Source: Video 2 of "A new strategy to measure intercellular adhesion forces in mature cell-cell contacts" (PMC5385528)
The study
The authors use fluidic probe force microscopy (FluidFM, an atomic force microscope with a hollow cantilever connected to a pressure system) to measure the adhesion of cultured cells to glass and to their neighbours, comparing isolated cells with cells in monolayers.

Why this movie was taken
It accompanies the measurements on L929 mouse fibroblasts in a monolayer, a cell type used to validate the method. The cells are untreated, on a glass coverslip in culture medium, seen in a single grey transmitted-light view on an inverted microscope; there is no fluorescent marker. The dark bar is the cantilever (about 36 µm wide, with an 8 µm opening). In the stated protocol it approaches a selected cell at 5 µm/s to a 50 nN set point, pauses 3 s, applies 800 mbar suction, and is retracted 95 µm at 5 µm/s with suction maintained. Scale bar 20 µm. No clock is printed and the frame interval is not stated.

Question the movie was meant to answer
What happens to the selected cell and to its neighbours in the monolayer when the cantilever contacts the cell, applies suction and is retracted?

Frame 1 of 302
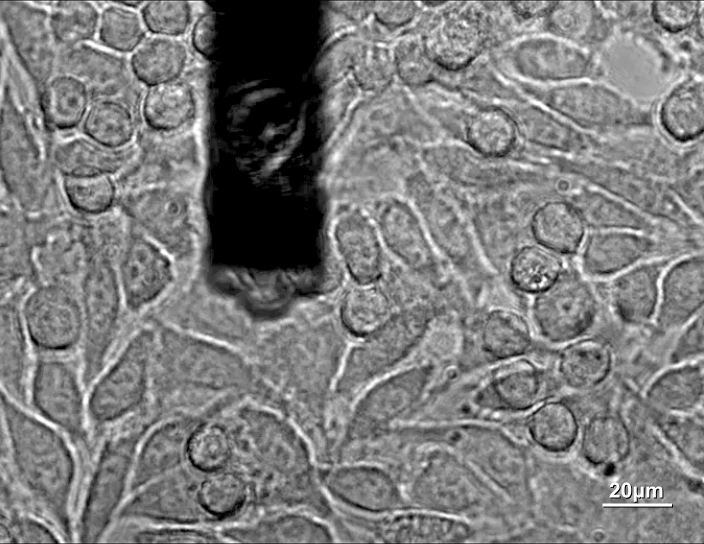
These L929 fibroblasts form a crowded, nearly closed layer in which each cell is held in two ways: to the glass below, through integrin-based adhesions to adsorbed matrix, and to its neighbours at the sides. Inside each cell, actomyosin tension pulls on those attachments and keeps the cell spread. Fibroblast contacts are generally looser than epithelial junctions, and in other work L cells are known to make very little classical cadherin, so lateral coupling here may be weak. Pulling one cell upward will load both sets of bonds together; comparing that force with the force for an isolated cell is how the study estimates the cell-cell share.

The layer is still intact around the probe. Most cells are flattened into spindles or polygons that fit against one another, with bright borders marking the thickness change at their edges, and only a small cell-free gap lies far from the cantilever. Scattered round, sharply outlined cells are poorly spread; they could be in mitosis, newly settled or loosely attached, and one frame cannot separate these. The cantilever already lies over the layer and hides the cells beneath it, probably including the target. No neighbour looks stretched or displaced, but this view cannot show whether the probe is touching or suction has begun.

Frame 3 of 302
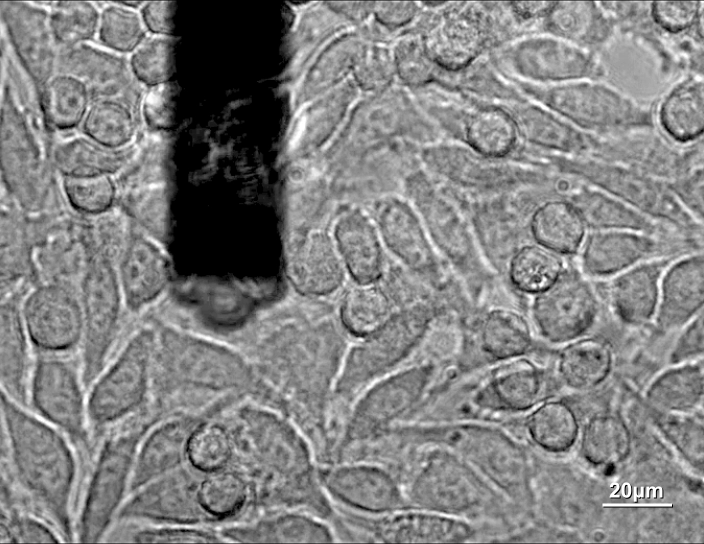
The fibroblasts are not yet bearing any visible load: the cantilever slides about 11 µm sideways over the layer, and no cell follows it. The neighbours on both sides keep their outlines and positions. A broad, rounded-polygonal cell that had been hidden is uncovered intact, still fitted against the elongated cell beside it. If the probe were holding a cell by suction, or pressing hard on the layer, this sideways move should shear the cell and tug at its borders, since its substrate adhesions and contacts would resist. The undisturbed layer therefore suggests that the probe is still clear of the cells and being positioned over a target, although very light contact cannot be excluded from above.

My earlier guess that the target already lay under the probe was premature, because the aperture end now covers a different part of the layer. The actual target remains unidentified, and adhesion has not yet been tested.

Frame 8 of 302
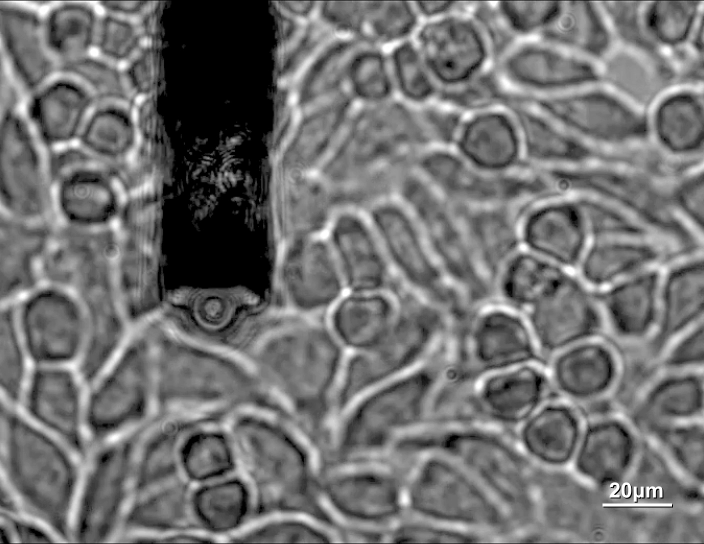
The fibroblasts are still unloaded and at rest. Every cell keeps its place and its neighbours, and no border is stretched or opened around the probe. The darker cell bodies and thicker bright borders are not a contraction or rounding response: they appear across the whole layer at once, far from the cantilever as well as beside it, because the focus has shifted from the cells to the probe.

The aperture is now sharp while the cells are blurred, so the opening sits at a different height from the plane where the cells were in focus, presumably above it. This supports the earlier reading that the probe is clear of the layer, though contact with the top of a tall cell is not strictly ruled out. The aperture had already sharpened slightly while the cells stayed in focus, so the probe may have come down a little.

Defocus also brings out the rounded cells most strongly, consistent with their being thicker than the spread fibroblasts, and so probably held to the glass over a smaller area.

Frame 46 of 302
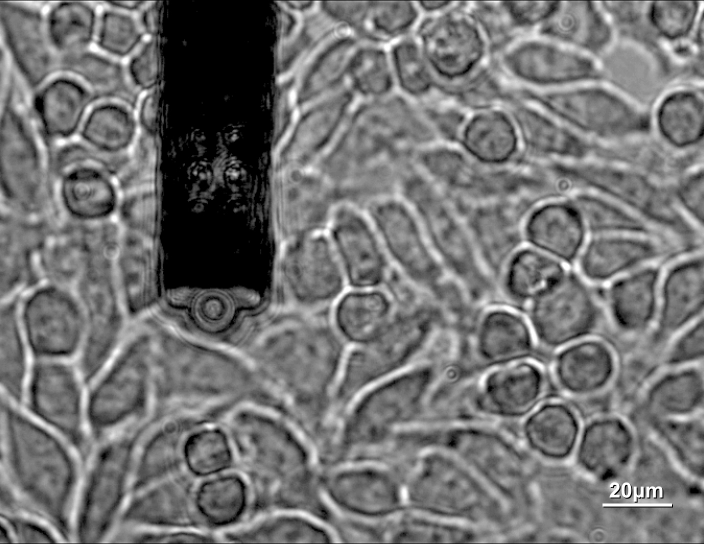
The fibroblasts still carry no visible load while the gap between them and the probe closes. The whole layer sharpens gradually and uniformly, near and far from the cantilever, while the aperture stays crisp and almost unmoved. That is what is expected if focus stays with the probe as the distance between probe and layer shrinks. Contact is unlikely yet, because the cells remain clearly more defocused than in frame 1, so the opening still lies well above their plane. This also confirms that the earlier darkening was optical: cell bodies and borders recover together, with no lasting rounding or contraction.

Sideways positioning seems finished. The aperture sits over or very near the border of the broad, spread cells at the cantilever tip, and the cell beneath it, wedged between these, is the likely target. The borders of the visible cells neither bow nor open, and the neighbours keep their places. With the probe still approaching, this stillness describes a layer at rest and says nothing yet about how firmly the cells are held.

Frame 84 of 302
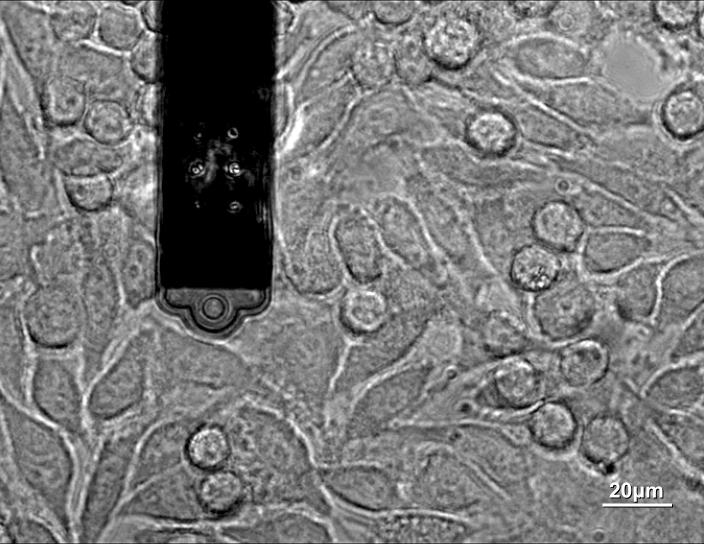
The fibroblasts still carry no visible load, and the probe has probably come down to a short distance above the cells. Cell detail and the aperture rim are now sharp together, after a gradual change shared by the whole layer. That change is still running from frame to frame without slowing, so a probe already stopped against a cell is unlikely. The spread cells beside the tip keep their outlines, with no dimple, opened border or shifted neighbour.

The rounded cells turn from dark to bright inside without clearly changing diameter or place. A tall, convex cell acts as a small lens, so this follows from the focus shift, not from a response to the probe; it supports their being thicker than the spread cells. In the cluster away from the probe, at least one rounded body lies within a spindle-shaped outline, so some probably rest on or overlap spread cells. That qualifies my assumption that rounded cells are held mainly to glass.

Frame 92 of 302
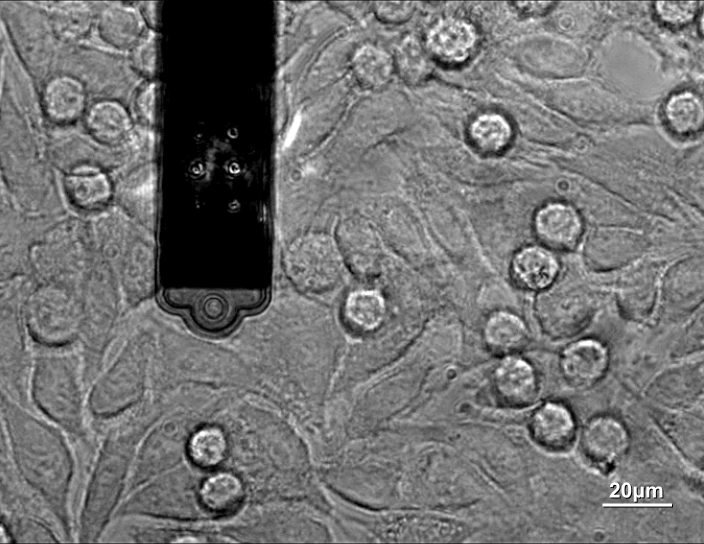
The fibroblasts show no sign of being pulled, and the probe has probably now come down to about the height of the spread cells. Across the whole layer these cells lose contrast together, and some bright borders fade or turn to thin dark lines. Thin, transparent cells are nearly invisible at exact focus in transmitted light, so the focus is probably reaching their plane rather than the cells thinning or losing contact. The aperture stays crisp, as expected if it descended with the focus. Frame 84, where borders were still bright, was therefore probably short of true cell focus.

Several bodies in the clusters now stand out as bright, dark-rimmed spheres, but they keep their places and approximate widths. They are probably thick cells revealed by the focus change, not cells rounding up. The cells visible at the tip show no dimple, tug or opened border, so contact and suction remain unproven.

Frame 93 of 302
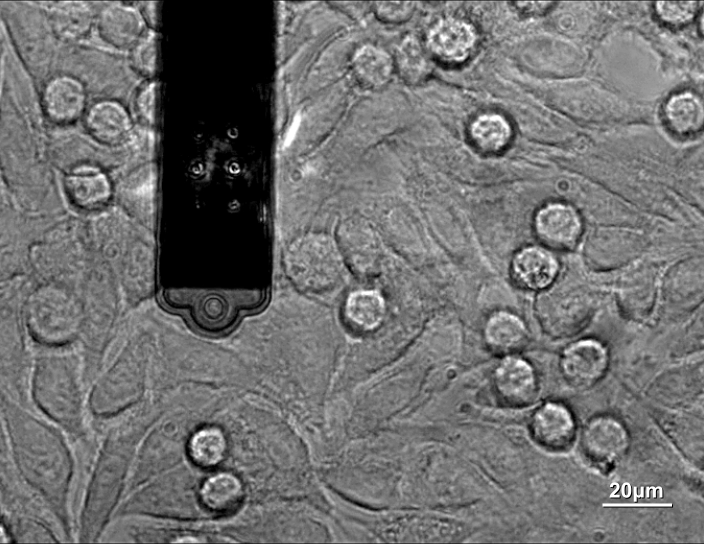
The fibroblasts show no mechanical response over this single-frame step, and the approach is probably still running. The layer's focus shifts by about as much as in the preceding steps, near and far from the tip, so the gap between probe and cells is probably still closing and the probe has not clearly come to rest. The spread cells at the cantilever tip and along its sides keep their outlines and contacts, and the aperture remains just as sharp over the same part of the layer.

The adhesions to glass and to neighbours therefore still show no sign of added load. A cell being lifted should drag its edge inward or tug at an adjoining border, and neither happens. A first touch on the cell top hidden under the probe could still go unseen, so this step does not show whether suction is on, and it says nothing yet about how strongly the cells are coupled.

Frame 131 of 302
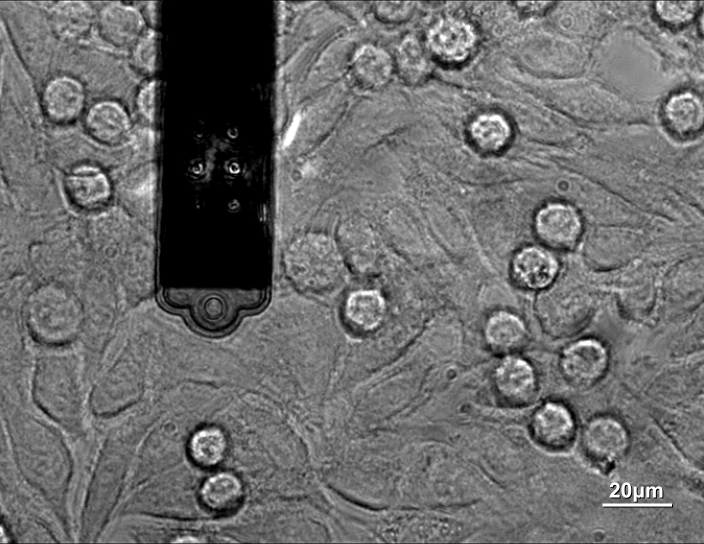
The probe has probably come to rest on its target, while the surrounding fibroblasts stay mechanically undisturbed. The layer-wide focus shift that accompanied the approach stops abruptly near frame 96 and does not resume, with the aperture still crisp, as expected when a descent ends at a force set point. About eleven frames later, at frames 107-108, the fine pattern within and just around the aperture changes slightly and stays changed, more than elsewhere in the layer. Suction drawing the hidden cell top against the opening would produce this, but a very small shift of the tip against the cell could look the same.

The neighbours show no answer to this contact. Borders of the broad cells beside the tip move by less than about 0.1 µm and none opens or is drawn toward the aperture, so pressing and probably gripping one cell passes little load sideways. The slight fading of some borders occurs far from the probe too and is optical.

The cells also show no detectable crawling, spreading or rounding. Cultured fibroblasts usually take minutes to move or reshape appreciably, so this interval is probably short, and later abrupt displacement could more readily be attributed to the probe. Adhesion itself has not yet been tested by a pull.

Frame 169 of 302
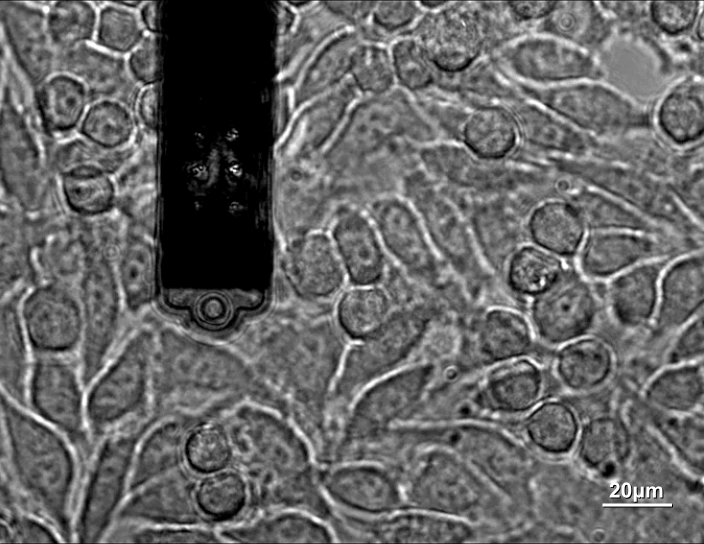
The selected fibroblast is probably now being pulled upward. From about frame 146 the layer leaves focus at a steady pace, retracing in reverse the changes seen during the approach, so probe and glass are probably separating. Away from the probe the cells look as they did at the same defocus on the way down: borders return in their former arrangement, and rounded cells switch from bright to dark inside without changing place or width. Their adhesions are unaltered.

The tip is the exception. Within a few frames its pattern departs from the one it had at equal defocus during the approach, and by frame 169 the difference reaches past the rim into the exposed margin of the cell wedged between the two broad neighbours, where granular texture appears. A cell held at the opening and starting to peel from the glass and its borders should change in just this place, although the peeling front is hidden.

The neighbours are not carried along. Their borders stay within about 0.2 µm of their earlier positions and no gap opens between them. Either the lateral bonds bear little force, or the neighbours' own substrate adhesions hold them against it.

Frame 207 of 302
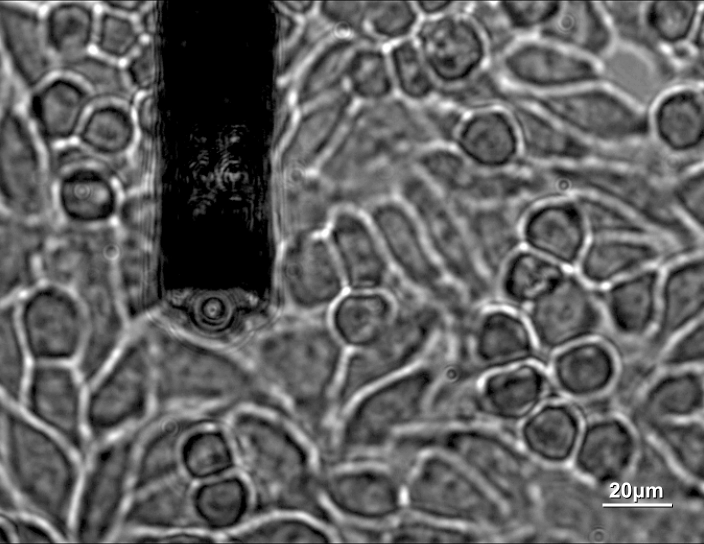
The pull on the selected fibroblast continues, and part of that cell is probably already hanging from the aperture. The layer is as defocused as it was early in the approach, but then the aperture rim was clean; now dark, granular material crowds around it and extends beyond the tip on the side facing the broad neighbours. Cytoplasm gathered under the opening would give this texture, and the focus shift cannot, because distant cells look nearly the same at both times. The probe has therefore probably risen well away from the layer, with a cell partly or wholly attached.

The neighbours remain anchored. Away from the tip each cell keeps its place and partners, and the broad cells show shifts of only about 0.2 µm, no larger than those measured far away. The border directly below the tip appears displaced by up to 0.4 µm, but it loses its partner if the target peels away, so its own optical profile may have changed. No border is dragged as a strand toward the aperture.

The moment the last bonds to glass or neighbours give way cannot be seen, since the cantilever still covers most of the site.

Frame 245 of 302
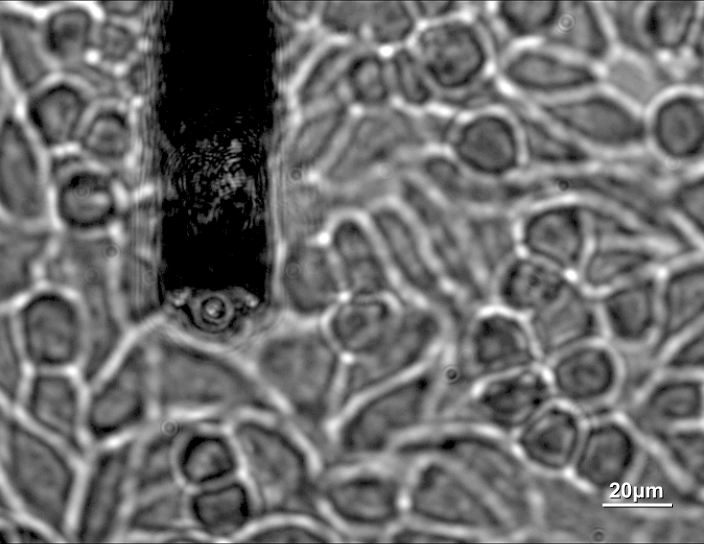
The visible fibroblasts stay attached while the probe rises farther, probably with the selected cell on it. Cell borders across the whole layer broaden and blur beyond anything seen during the approach, yet the aperture stays recognizable, so the separation between them now probably exceeds that at the start of the descent. The dark, granular material around the opening persists and partly overlies its rim, as expected if a lifted cell is contracting into a compact body once its cortex is no longer held out by adhesions.

The borders of the broad cells at the tip stand out more. That could mean that the cell once fitted between them has left, or slight tension from remaining attachments, but distant borders thicken too and I see no clear displacement. No neighbour recoils abruptly, as it might if strongly loaded contacts snapped, and no strand is seen bridging from a neighbour to the probe.

The cantilever still hides most of the site, so the gap that removal should leave cannot yet be judged. The rounded cell beside the tip fades in place, as part of the general defocus, with no sign of spreading.

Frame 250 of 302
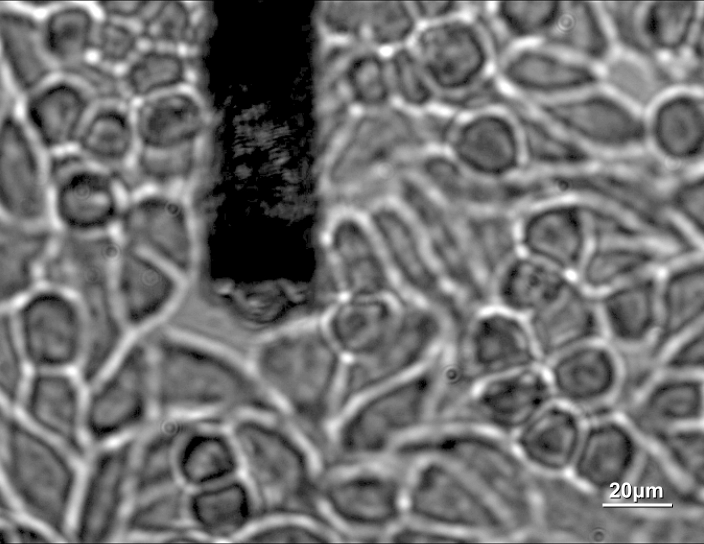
The selected fibroblast has left the layer. Once the cantilever slides about 14 µm sideways, it uncovers a smooth, featureless patch beside the tip, where the aperture had been. The patch is bounded by the bright borders of surrounding cells and resembles the cell-free gap far from the probe. In frame 1, before the pull, the exposed part of this site carried the mottled, streaked texture of a spread cell, so it is very probably glass newly bared by lifting that cell, although part remains covered.

The neighbours stay put during the move, and the cells uncovered along the cantilever are intact and still fitted together. Any cell held at the aperture must therefore already be free of them. Its lateral bonds gave way without visibly dragging neighbours along, consistent with weak coupling in L929 cells, which are described elsewhere as growing in loose colonies without gap junctions (PMC2246987).

The defocus of the layer no longer changes during the slide, so the upward pull has probably ended. The tip blurs mainly because it is moving, and whether it carries the whole cell cannot be judged in this frame.

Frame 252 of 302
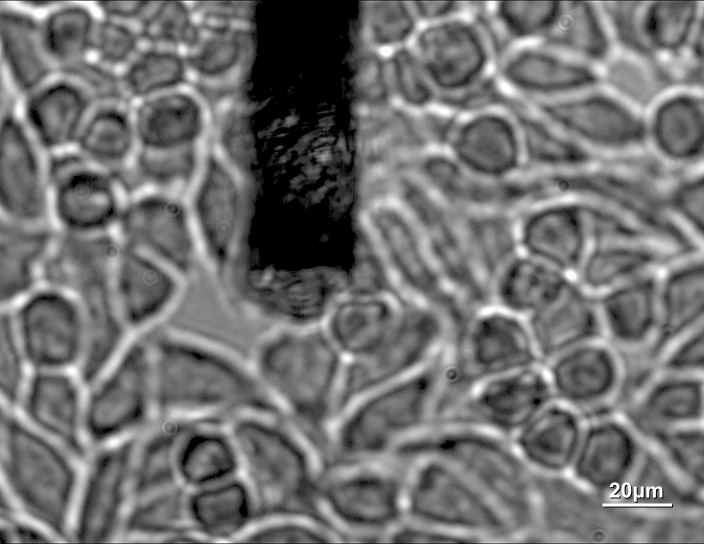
The neighbours show no sign of being tethered to whatever the probe may hold. As the cantilever slides roughly another 12 µm sideways, no border follows it and the cells it passes over keep their shapes. If a cell is held at the aperture, its bonds to glass and neighbours have already been broken.

The move uncovers a slender spindle cell, intact and still fitted along the cells beside it, whose tapered end reaches the smooth patch. More of the patch is now exposed, and it stays even and featureless, with no nucleus or cell body, which strengthens the reading of bare glass. Its surrounding cells have neither recoiled nor begun spreading into it; filling a gap would probably take much longer than this.

A pre-existing gap is unlikely, because the corner of this site left uncovered in frame 1 held textured cell material up to the same neighbouring borders. The part that was hidden then cannot be checked. The translucent tip changes texture as it moves, but motion blur keeps any cell outline there from being recognized.

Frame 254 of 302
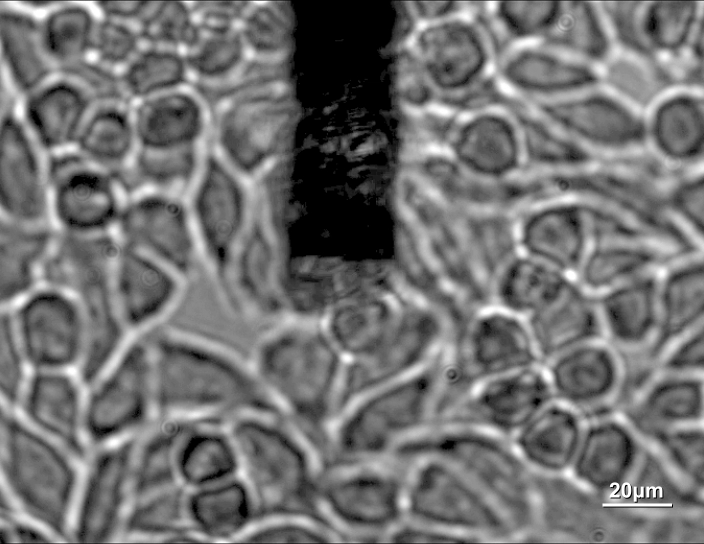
The surviving neighbours remain anchored and fitted together, so the missing-cell site now looks confined to one small patch. As the probe slides roughly another 12 µm the same way, it uncovers a broad polygonal cell and a slender spindle, meeting an adjacent cell at an intact Y-shaped junction. These cells close off the side of the patch that had been hidden. The patch is roughly 20 µm or a little more across, about the footprint of one spread cell, which fits removal of a single cell rather than a torn sheet.

Its edges neither retract nor advance. No cell fragment is evident on the exposed surface, but thin membrane strands or adhesion remnants left on the glass would be lost in this defocus.

The rounded cell at the tip holds its place as the tip passes over it, so the probe is probably clear of the layer. The tip is smeared by its own motion, so a captured cell can be neither distinguished nor excluded.

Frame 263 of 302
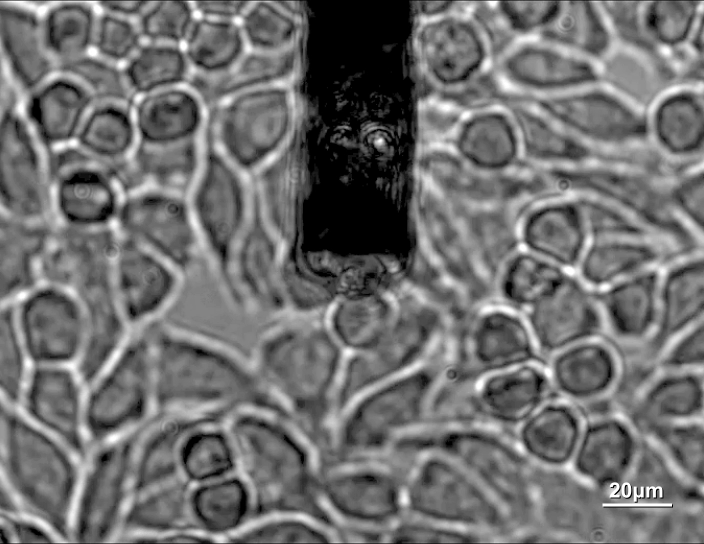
The probe now probably carries the detached fibroblast, while the layer it came from stays at rest. Once the cantilever comes to a stop after a last sideways step of about 4-5 µm, a compact, granular body becomes distinct at the aperture. It is roughly 12-16 µm across, wider than the 8 µm opening, and keeps its shape and place on the tip. It continues the granular material that gathered around the opening during the pull, whereas the same tip was clean during the approach. A cell pulled off its adhesions should gather into such a body, because its cortical actomyosin tension is no longer resisted by the glass. Aperture detail overlapping the cells below contributes to the outline, but the bared site makes capture by far the simplest reading.

The neighbours keep their borders, and the smooth patch neither widens nor fills, so no delayed recoil is visible. The slight sharpening of the whole layer after the stop is a single step of focus. The rounded cell next to the tip remains in place, with no sign of being attached to the granular body.

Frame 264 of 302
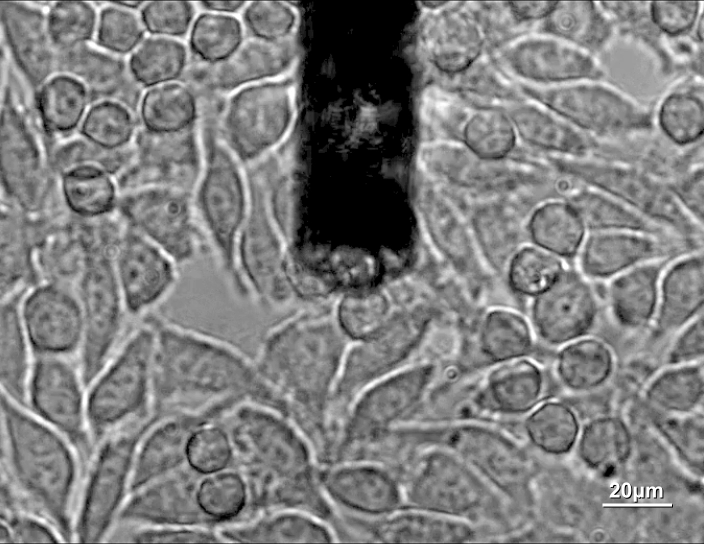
The site beside the spread neighbours is now almost certainly bare glass, and the captured-cell reading gains support. The focus jumps to the cell layer within one frame, so this may be a cut with hidden elapsed time. Granular cytoplasm and some nuclei now resolve in the surrounding fibroblasts, yet the patch stays completely smooth. It resembles the distant cell-free gap, and no large remnant or retraction fibre is evident on it, though fine adhesion remnants are below what this view can resolve. It is roughly 30 by 25 µm, larger than my frame 254 estimate but still plausible for one spread cell.

The body at the aperture becomes clearer along with the layer, showing a rounded outline with granular contents and bright rims. The cantilever's sides remain softer than when the probe was down among the cells, so it probably hovers above them with a detached, rounded fibroblast on its tip. Structure within the tip could contribute to the outline.

The neighbours bordering the patch remain spread, without obvious blebbing, rounding or tearing, so detachment appears to have spared them, as weak lateral coupling would allow.

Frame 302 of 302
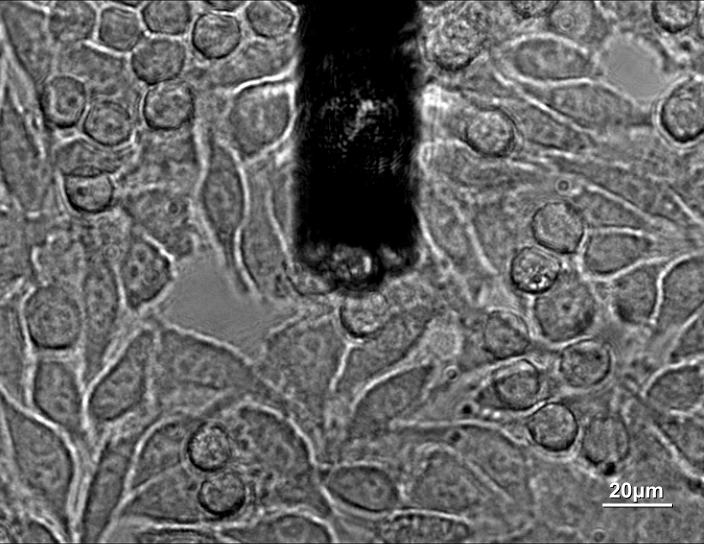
The neighbouring fibroblasts have settled into a stable state around the lost cell's site. Fine detail returns within a few frames of frame 264, then nothing moves through the final frame. With cytoplasmic granules now well resolved around it, the patch still shows no more texture than the distant cell-free gap, so bare glass is the firm reading. Its bordering cells neither retract, bleb nor spread inward, and the spread neighbours that can be compared lie within about 0.1 µm of where they were in frame 1. Their own adhesions evidently still balance their tension despite the free edge, and closing the gap by crawling would probably take much longer than this clip.

The compact body stays at the aperture, as expected for a detached, rounded fibroblast held by suction or by adhesion to the tip. The cantilever's sides are still softer than they were at contact, consistent with a probe hovering above the layer.

Overall, the movie supports removal of probably one cell without visible damage to neighbours. That fits weak lateral coupling, but the rupture itself was hidden, and only force curves can measure the cell-cell share.

